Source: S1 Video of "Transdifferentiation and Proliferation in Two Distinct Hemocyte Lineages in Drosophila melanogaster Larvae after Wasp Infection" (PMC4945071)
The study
The authors use flow cytometry and microscopy with two fluorescent blood cell reporters to follow the blood cells (hemocytes) of Drosophila melanogaster larvae after parasitoid wasps (Leptopilina) lay eggs in them.

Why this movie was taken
To watch hemocytes attached to a wasp egg over time. Larvae carrying both reporters (Me/w) were infected by L. boulardi; eggs were dissected out 16 h after infection (a related figure legend says 14 h), cultured in a glass bottom dish and imaged by confocal microscopy (20x, 3D stacks with 1 µm steps) every 25 min for 14 h. Green: eaterGFP, a plasmatocyte reporter with a nuclear localization signal. Red: msnCherry, a cytoplasmic lamellocyte reporter. The movie opens with a greyscale transmitted-light view on the left and a blank right panel; later the left panel shows fluorescence and the right appears to be an enlargement of part of it. White arrows mark two example cells. The printed clock appears to be h:min of imaging, ending at 14:10. Scale bar length is not stated for the movie (50 µm in the related figure).

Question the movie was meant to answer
Do hemocytes attached to the wasp egg change in reporter signal, shape or position over time, and if so, how?

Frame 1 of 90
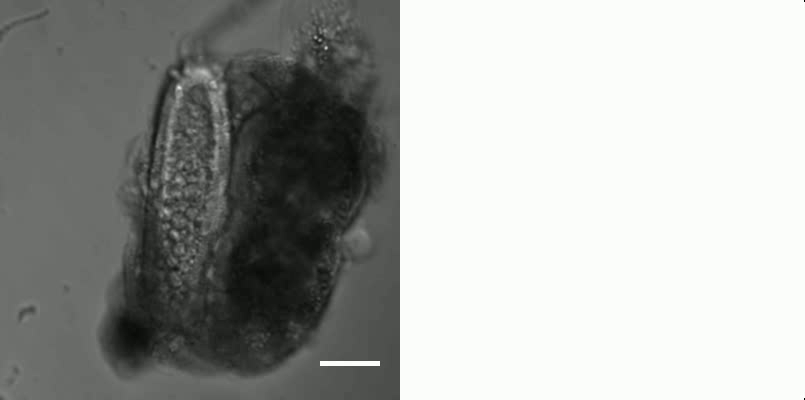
A parasitoid egg sits inside a fruit fly larva's body cavity as a foreign object too large for any one blood cell to engulf, so the larva's hemocytes must wall it off together. In Drosophila generally, plasmatocytes, the round phagocytes that dominate the blood, reach the egg first and adhere. Lamellocytes, large flat cells rarely seen in healthy larvae, then appear, spread over it in layers and help form a melanized capsule. L. boulardi often counters this with venom and by lodging its egg against host tissue. Lamellocytes may arise from dedicated precursors or by conversion of plasmatocytes; eaterGFP in the nucleus and msnCherry in the cytoplasm let one cell be scored for both identities as it sits on the egg.

Here the egg, dissected about 14–16 h after infection, appears as an elongated body with a smooth, refractile boundary around a granular, globular interior, probably yolk or embryonic cells. It lies tight against a dense, opaque mass, probably host tissue such as gut; thickness alone could make it dark, so I would not call it melanin. Small bumps along the egg's flank may be attached hemocytes, but transmitted light cannot identify them. No reporter is shown yet, so plasmatocyte or lamellocyte state is still unknown.

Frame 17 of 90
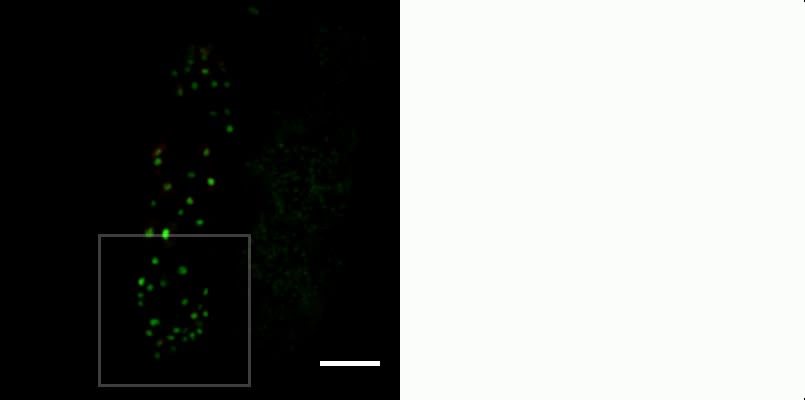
The egg carries roughly fifty attached hemocytes, and most still read as plasmatocytes. Their eaterGFP-positive nuclei are scattered over its whole length, cluster at the exposed tip and trace the other end, which was hard to see in transmitted light. The neighbouring mass shows only weak, diffuse speckle without clear nuclei, probably autofluorescence, so the hemocytes are on the egg rather than on that tissue. This fits plasmatocytes arriving first. The gaps between nuclei suggest a sparse layer, although cytoplasm without msnCherry would be invisible and could already fill them.

A few cells, mainly on one flank and at the tip, also show faint msnCherry around or beside a GFP-positive nucleus. They may be starting the lamellocyte program while retaining plasmatocyte reporter protein, but overlapping neighbours could look similar. The signals appear here because the view fades from transmitted light to fluorescence, so this is not reporter induction; nuclei hold their positions. The fringe outside the flank is mostly unlabelled, which weakens my earlier suggestion that its bumps are hemocytes.

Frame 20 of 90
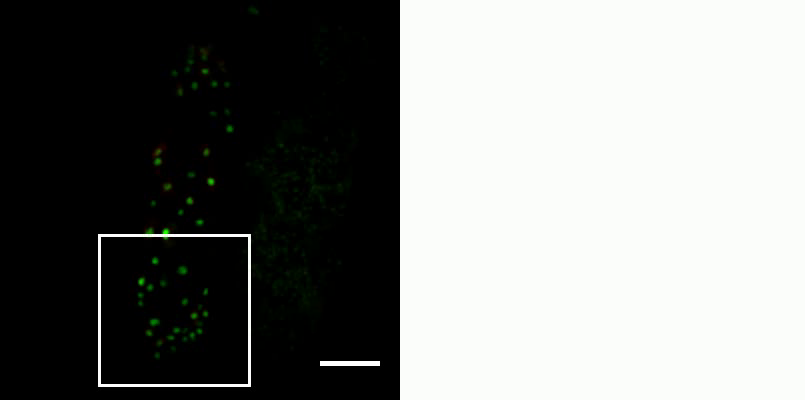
The hemocytes did not change over this interval: every eaterGFP nucleus keeps its place and brightness, and msnCherry stays equally faint. This appears to be one held time point while the region to be followed is outlined, so it does not show that the cells are static.

The chosen end of the egg makes a useful baseline. Its roughly two dozen hemocytes are nearly all eaterGFP-positive, with at most a trace of msnCherry beside a few nuclei near the end, so most still read as plasmatocytes. If msnCherry later rises around nuclei that already carry eaterGFP, that would favour conversion of attached plasmatocytes; msnCherry cells entering from outside would instead point to recruitment of lamellocytes. The nuclei already differ in eaterGFP brightness, which could reflect different reporter levels or simply depth on the curved egg, so dimness alone should not yet be read as loss of plasmatocyte identity.

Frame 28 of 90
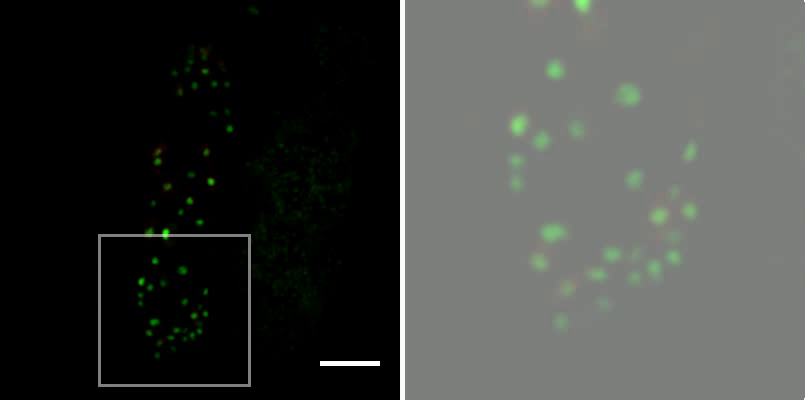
The hemocytes are unchanged: eaterGFP nuclei keep their positions and relative brightness on the whole egg, and their gradual appearance in the enlargement is a fade-in of what seems to be the same time point, not reporter induction.

The closer view sharpens the starting state. Around two dozen hemocytes at this end carry compact, mostly round eaterGFP nuclei, so they still read as plasmatocytes. A weak msnCherry haze surrounds one of the brighter nuclei on the flank facing the neighbouring tissue and lies beside a few nuclei toward the egg's end. That placement fits cytoplasmic msnCherry in cells that also hold nuclear eaterGFP, perhaps an early intermediate state, although overlap with a neighbouring cell remains possible. With so little msnCherry, cell outlines are mostly invisible, so rounded versus flattened shape cannot yet be judged. One bilobed eaterGFP signal could be two touching cells or a dividing one; a single time point cannot decide.

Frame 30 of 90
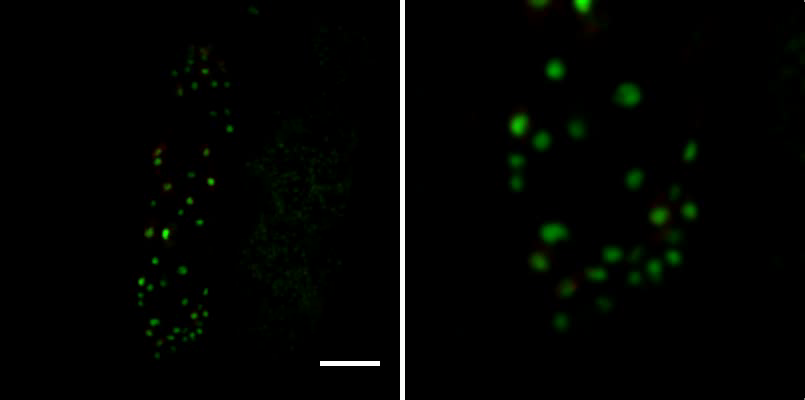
The hemocytes on the egg did not change over this interval. Every eaterGFP nucleus keeps its place, shape and relative brightness while the enlargement finishes fading in, so this still appears to be the starting time point.

With the veil gone, the plasmatocyte baseline is firmer: nearly all hemocytes at this end have eaterGFP nuclei with no detectable msnCherry around them. The few msnCherry traces are real but weak. On the flank facing the neighbouring tissue, msnCherry overlies a bright eaterGFP nucleus and continues unevenly to one side and toward a dimmer nucleus, so which cell owns all of it is uncertain. An equally faint trace lies on one of the brightest eaterGFP nuclei on the opposite flank, so early lamellocyte-reporter expression is not limited to the tissue side. The irregular patch could be cytoplasm beginning to spread over the egg, or a thin neighbouring cell partly overlapped. Cells whose msnCherry is this low now are the ones to follow: a rise there would probably mean new reporter expression in attached cells rather than arrivals.

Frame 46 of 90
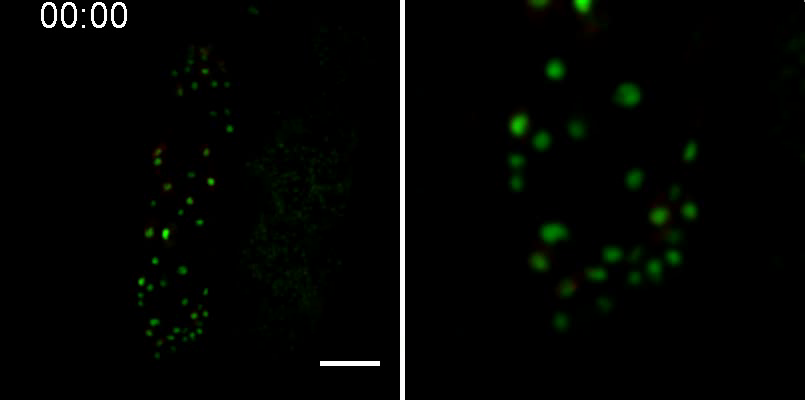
The hemocytes have not changed: eaterGFP nuclei and msnCherry traces match the previous view, and the clock now reads 00:00. This confirms that everything so far in fluorescence has been one starting time point, so cell movement, spreading and reporter change are all still untested.

The authors' arrows briefly picked out two attached cells on opposite flanks. One is the eaterGFP-bright cell facing the neighbouring tissue, with the uneven msnCherry patches beside it. The other, next to the bilobed signal, has a dimmer eaterGFP nucleus overlaid by weak msnCherry, with a faint extension toward its neighbour. Both are probably plasmatocyte-derived cells with low lamellocyte reporter expression, which would make them candidate intermediates. Because msnCherry is cytoplasmic, its overlap with a nucleus probably reflects cytoplasm above or below it, or a thin overlapping neighbour. If msnCherry rises and spreads around these same nuclei, conversion on the egg becomes the better explanation.

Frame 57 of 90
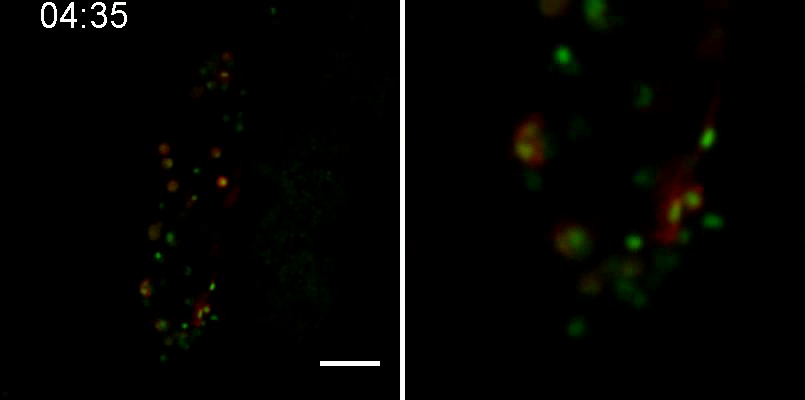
Attached hemocytes are turning up the lamellocyte reporter while still carrying plasmatocyte reporter protein, so conversion on the egg now looks better supported than recruitment for these cells. By 00:50 msnCherry is rising around nuclei already positive for eaterGFP, and by 04:35 it marks many cells along the egg. A climb over hours fits new expression. One exception matters: from about 02:30 a faint, elongated msnCherry patch builds up on the flank facing the neighbouring tissue with no eaterGFP nucleus inside it. It brightens in place, but could be an eaterGFP-negative lamellocyte, or a cell whose nucleus is out of view.

The double-positive cells differ. Facing the tissue, msnCherry cytoplasm surrounds two close eaterGFP nuclei and stretches along the flank, with a thin strand reaching a third, elongated nucleus; this is probably spreading. On the opposite flank, msnCherry cells stay rounded. There neighbouring eaterGFP cells crowd onto one bright msnCherry cell, and the second arrowed cell and its bilobed neighbour merge into one broad signal, perhaps overlapping or fused cells. In some rounded cells eaterGFP widens from a compact nucleus to most of the cell, suggesting that nuclei leak or are damaged.

eaterGFP has dimmed in many nuclei, including some without msnCherry. The neighbouring tissue's diffuse signal also halves, so bleaching or depth probably contributes.

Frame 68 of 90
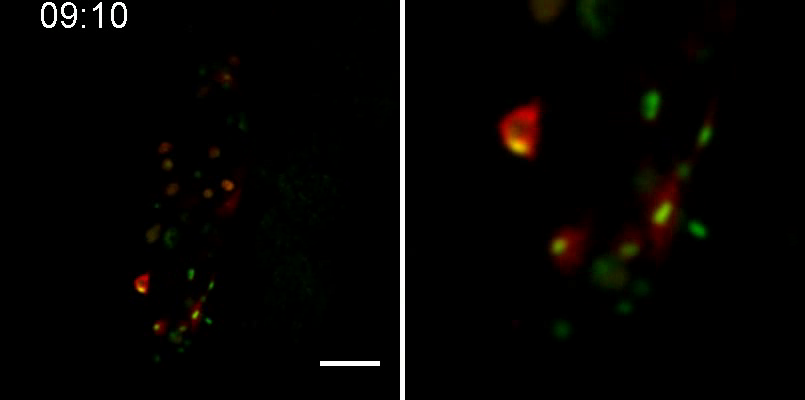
Attached hemocytes are now adding lamellocyte-like spreading to reporter gain, further supporting conversion on the egg. The msnCherry of the cell on the flank away from the neighbouring tissue roughly triples between 04:35 and 09:10. As crowded eaterGFP neighbours separate from it or fade, it draws out a tapered process, longest at 07:30–07:55, then broadens into a wedge whose middle is already dimmer than its rim by 08:20. Its eaterGFP ends up bright at one edge. A second cell nearer the egg's end extends an msnCherry-positive skirt after an overlapping neighbour moves off.

On the opposite flank, the two close nuclei belonged to separate cells. One stays elongated within spread cytoplasm; the other's cell becomes a disk of evenly mixed reporters at 07:55 and 08:20 and is gone by 08:45. It probably lost nuclear integrity and died, though detachment is possible. Farther along the egg, eaterGFP in the brightest rounded double-positive cell also spreads beyond its nucleus by 09:10. Beside that cell, the elongated msnCherry patch without a clear eaterGFP nucleus keeps growing, so conversion may not explain every msnCherry cell.

In the spread cell, nuclear eaterGFP nearly doubles between 05:25 and 09:10 while the tissue's diffuse signal falls. That favours continued expression over leftover protein, although a flatter nucleus or a change in depth could also brighten it.

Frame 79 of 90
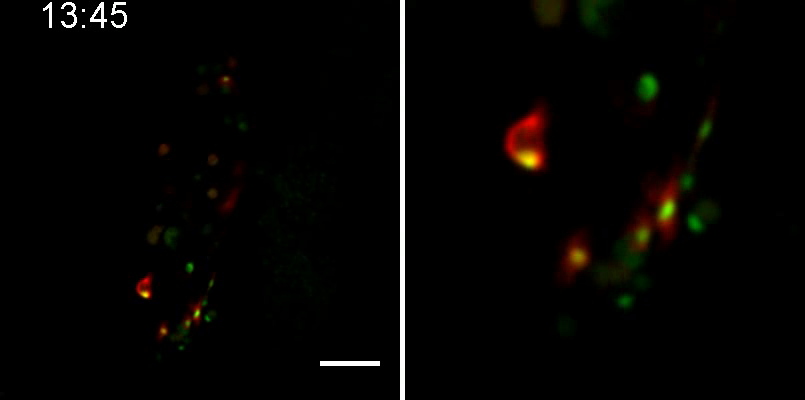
The egg-bound hemocytes now mostly hold or remodel the lamellocyte-like shapes they acquired earlier; msnCherry along the egg levels off at about 10:25 rather than rising in many new cells. The wedge-shaped cell stays anchored, and the dim middle inside its msnCherry rim deepens by 10:25 and then holds to 13:45, with eaterGFP bright at one corner. Its centre may have thinned as it flattened, or may hold a vacuole or an overlapped nucleus; a single view cannot tell.

Spreading is not one-way: the second cell draws its skirt back into a smaller body around its nucleus, while its neighbour gains msnCherry and lines up with the spread cell on the opposite flank. That spread cell's elongated eaterGFP nucleus brightens further, so hours of strong msnCherry have not erased the plasmatocyte reporter. The msnCherry patch without a clear eaterGFP nucleus also persists on that flank.

Farther along the egg, rounded double-positive cells vanish abruptly: the brightest, whose eaterGFP had already spread beyond its nucleus, between 10:25 and 10:50, and two others between 13:20 and 13:45. Loss within one interval fits detachment or lysis better than fading. An eaterGFP nucleus without clear msnCherry stays bright, showing that conversion is uneven.

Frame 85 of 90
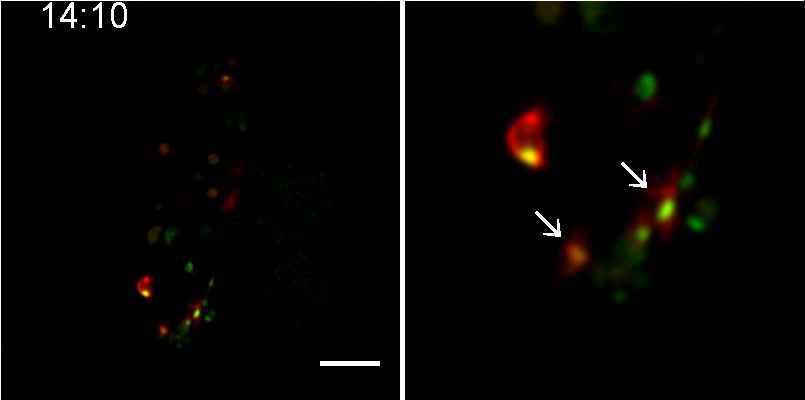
The attached hemocytes end as a mixed population. In this last 25 min step most cells hold their shape, and the picture then stays at 14:10. The arrows return to two cells, probably the pair marked at the start. The one facing the neighbouring tissue began with patchy msnCherry and now has spread, branching msnCherry cytoplasm around a bright, elongated eaterGFP nucleus. The other, near the egg's end, keeps msnCherry while its eaterGFP dims in this step. Similar dips at 10:50 and 12:55 recovered, so this is more likely a shift in depth or shape than lasting loss of the plasmatocyte reporter; a faint nucleus at the very end also drops out of view. If it is the original cell, the earlier merged signal was overlap, not fusion.

Together this favours plasmatocytes becoming lamellocyte-like on the egg while retaining eaterGFP. Conversion is incomplete: several cells still show eaterGFP without clear msnCherry. It may also not be the only source, because a spread msnCherry patch remains without a clear eaterGFP nucleus. Because the egg was cultured outside the larva, the lack of arrivals cannot exclude recruitment of circulating lamellocytes in vivo, and cells may have been primed before dissection.

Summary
Drosophila larvae wall off a parasitoid egg with hemocytes: in general, plasmatocytes adhere first, then flat lamellocytes cover the egg. At 00:00 this dissected egg carried roughly fifty hemocytes with eaterGFP-positive nuclei and only traces of msnCherry, so most read as plasmatocytes. By 00:50 msnCherry was rising around nuclei that already held eaterGFP, and by 04:35 it marked many cells along the egg. Shape change followed in only some of them. By 09:10 one cell had extended a tapered process and broadened into a wedge, while cells facing the neighbouring tissue spread along the flank. From about 02:30 a spread msnCherry patch without a visible eaterGFP nucleus also built up on that flank. From 09:10 to 14:10 msnCherry levelled off and cells mainly held or remodelled their shapes, while several rounded double-positive cells vanished abruptly. Many eaterGFP signals dimmed or disappeared, although the spread cell's nucleus brightened. The final population was mixed: spread double-positive cells, rounded double-positive cells, eaterGFP cells without clear msnCherry, and the msnCherry patch without clear eaterGFP.

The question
Yes: attached hemocytes changed in reporter signal, shape and, modestly, position. Frame 46 (00:00) shows compact eaterGFP nuclei with almost no msnCherry; frames 57 and 68 (to 09:10) show msnCherry gain and spreading; frames 79 and 85 (to 14:10) show retained eaterGFP, remodelling and cell loss. For the double-positive cells, plasmatocyte-to-lamellocyte-like conversion on the egg is the best reading. Other work agrees that this route exists: plasmatocytes can become lamellocytes in culture, and lineage tracing after L. boulardi infection finds lamellocytes derived from them (PMC2988793). No msnCherry-bright cell was seen moving in, but the patch without eaterGFP brightened in place and its origin is unknown. The 25 min intervals, overlapping cells and cell losses leave some identities uncertain, reporters do not prove mature lamellocyte function, and culture excludes recruitment from circulation.

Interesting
First, msnCherry gain and spreading seem separable: several double-positive cells farther along the egg stayed round at 09:10 and 14:10. In many of these eaterGFP had widened from a compact nucleus to most of the cell, and some later vanished within one interval, so they may be damaged or dying rather than stalled intermediates. I am fairly sure of the pattern, unsure of its cause, since others persisted for hours. A viability dye, a nuclear-envelope marker and an actin reporter would separate these.

Second, several of the elongated or branched cells, including the msnCherry patch without clear eaterGFP, lie on the flank facing the neighbouring tissue. Contact or tension there might promote flattening, and the patch could be a lamellocyte of separate origin. Confidence is low with one egg and uneven depth; compare free and tissue-attached eggs, perturb integrins or myosin, and add a DNA label and lineage mark.

Third, distinct eaterGFP signals on the whole egg fell from about 48 to about 23. Hemocytes may die, detach or lose expression, and wasp venom or culture stress could contribute. Bleaching or depth probably also plays a part, because the neighbouring tissue's diffuse signal fell by about 70 percent. The decline is clear, its cause unknown. A constitutive nuclear marker, a caspase reporter and eggs from an avirulent wasp strain would help.

